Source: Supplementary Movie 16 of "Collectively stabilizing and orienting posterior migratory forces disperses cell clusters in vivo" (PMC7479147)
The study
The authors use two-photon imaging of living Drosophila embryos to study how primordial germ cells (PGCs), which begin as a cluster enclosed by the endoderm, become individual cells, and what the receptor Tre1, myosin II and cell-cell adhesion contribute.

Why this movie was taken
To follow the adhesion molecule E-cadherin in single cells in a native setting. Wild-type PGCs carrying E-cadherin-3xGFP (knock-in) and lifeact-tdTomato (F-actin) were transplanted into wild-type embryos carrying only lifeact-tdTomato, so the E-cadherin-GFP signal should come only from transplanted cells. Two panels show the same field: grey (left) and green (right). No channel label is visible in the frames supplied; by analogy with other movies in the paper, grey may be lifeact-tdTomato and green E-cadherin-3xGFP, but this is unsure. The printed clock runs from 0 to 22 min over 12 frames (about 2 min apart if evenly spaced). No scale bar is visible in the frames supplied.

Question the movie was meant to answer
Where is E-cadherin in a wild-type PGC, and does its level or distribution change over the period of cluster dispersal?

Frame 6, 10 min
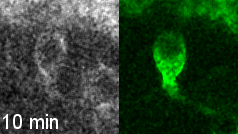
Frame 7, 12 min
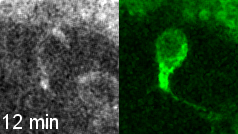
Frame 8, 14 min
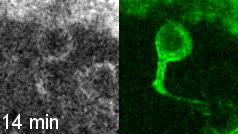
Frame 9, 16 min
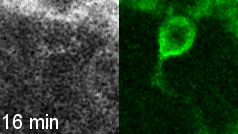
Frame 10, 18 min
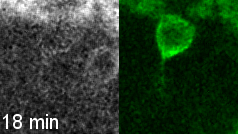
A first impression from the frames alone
The sharp stalk-tether bend implies a lateral anchor at the foot, separate from the link to the other labelled object. Seen: the stalk and tether meet at a marked angle at 12-14 min. The foot is angular, has a small spur or corner on the side opposite the tether, and overlaps a presumed F-actin spot; it shifts little while the body advances. Established: a free strand under tension between two pulling bodies straightens. Inference: the persisting bend needs a sideways force, so the foot is probably held by a host cell or matrix. The cell would then have two rear attachments, one to its surroundings and one to its presumed sister. This gives geometric support for anchorage, independent of the foot's small displacement. A slack tether or a bend out of the plane could look similar.

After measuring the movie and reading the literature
Bent tail of one departing germ cell
In one fly germ cell leaving its cluster, the tail makes a real, sharp corner with a thin trailing strand in two clear frames, but with a single optical slice and no force test we cannot say whether anything holds the tail sideways.

When a Drosophila germ cell leaves its cluster, its rear narrows into a tail. In this one cell the tail ends in an E-cadherin-rich foot, and a much thinner strand runs from the foot to the lower right. The first reader saw a sharp corner there and inferred that something holds the foot sideways. The tests that would decide this, cutting the strands, labelling host membranes and imaging in depth, cannot be done on this movie.

The corner is real in this cell (1 of 1, two clear frames). The angle between stalk and strand falls from about 136 degrees at 10 min to 111 at 12 and 97 at 14; a cruder fit gives about 117 and 105. The actin focus at the foot is real at 12 and 14 min and gone by 16. Two parts of the description need correcting. The foot is not still: it slides about 4 um sideways between 10 and 14 min, and only its sideways position holds from 14 to 16 min. The thin spur is clear only at 12 min, and similar faint patches occur elsewhere around the cell. The angular outer corner at 14 min is solid.

What makes the corner is untested. The strand existed before the stalk and has the same slope at 6 and 12 min, as if the cell moved off and left its rear behind. If both strands pull, something must push or pull the foot down and left. An anchor would do it, but so would an unlabelled cell inside the bend or a stiff tail, and a slack strand needs no force. Several measurements go against a taut strand on a fixed anchor: at 14 min the strand bows and its slope drops to 15 degrees; the host ring shifts by 7-10 px while the foot appears still; the spur does not persist. Against draping, the visible host germ cell is about 11 um away and the gap shows no clear cell. The movie is one plane, and the whole tail fades together at 16 min.

None of five other movies shows a second case, and none follows E-cadherin in a separating wild-type cell. Fig. 6a prints the bent tail at 12 min; no passage I read comments on it. PMC13273321 already reports E-cadherin foci that appear to anchor germ cells to gut epithelium. Tre1-deficient fly hemocytes keep multiple tethers (PMC13694715).

What is left is a modest lead in one cell: a possible three-way junction at the foot.

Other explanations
1. Slack or passively embedded tether, no side force needed (about 25%). For: bow, second turn and slope change at 14 min. Against: straight at 12 min.
2. Draping round an unlabelled cell on the inner side (about 20%, included in the 50%). For: outward bow; a host germ cell ring lies on the concave side. Against: that ring is about 30 px (11 um) from the foot, and the gap shows no clear cell (lifeact 44-58, controls 49-65). Needs no second attachment.
3. Bend out of plane or focus change (about 15%). For: single Z plane; stalk, foot and tether fade together at 16 min (stalk about 38 to about 10 SD). Against: sharp and bright at 12-14 min. Not excluded.
4. Stiff actin-rich rear that holds a corner unaided (about 10%). For: actin focus at the foot. Untested.
Tissue flow could add to any of these: the host ring moves or changes shape and no stable local reference exists.

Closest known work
Nearest: PMC13273321 (opened, passages): E-cadherin foci between Drosophila germ cells and lateral gut epithelium 'appear to anchor the germ cell to the baso-lateral epithelial membrane as the germ cells move forward'. Same cell type, molecule and anchoring idea. Left as new: only the possibility that a tail foot is held sideways while a second thin strand runs elsewhere, in one cell; its movies were not seen.
PMC7479147 (source, opened): tails, actin foci and PGC-PGC tethers the same; no bend or lateral anchor in passages read.
PMC13694715 (opened, passages): Tre1-deficient fly hemocytes keep multiple lagging tethers to vein wall cells and vein interior; multiple rear links the same, cell type and mutant state differ.
PMC7588466 (not opened; search abstract): E-cadherin friction and actin flow in zebrafish germ cells; not tail anchors.

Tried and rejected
Spur as a repeatable third strand: 1 of 3 frames, with similar patches elsewhere. A host cell filling the notch: no clear F-actin ring or dark body. Foot as a fixed point throughout: it slides about 4 um sideways at 10-14 min and moves back about 3 px at 18 min. Top-tissue phase correlation as drift reference: near-zero shifts, probably locked to fixed structure or the crop edge; not used. Foot recoil in Movie 3: the outline moves about 5 px between 12 and 14 min when the stalk breaks, but outlines are hand-drawn and extraction was contaminated; suggestive only. First script failed on an import.

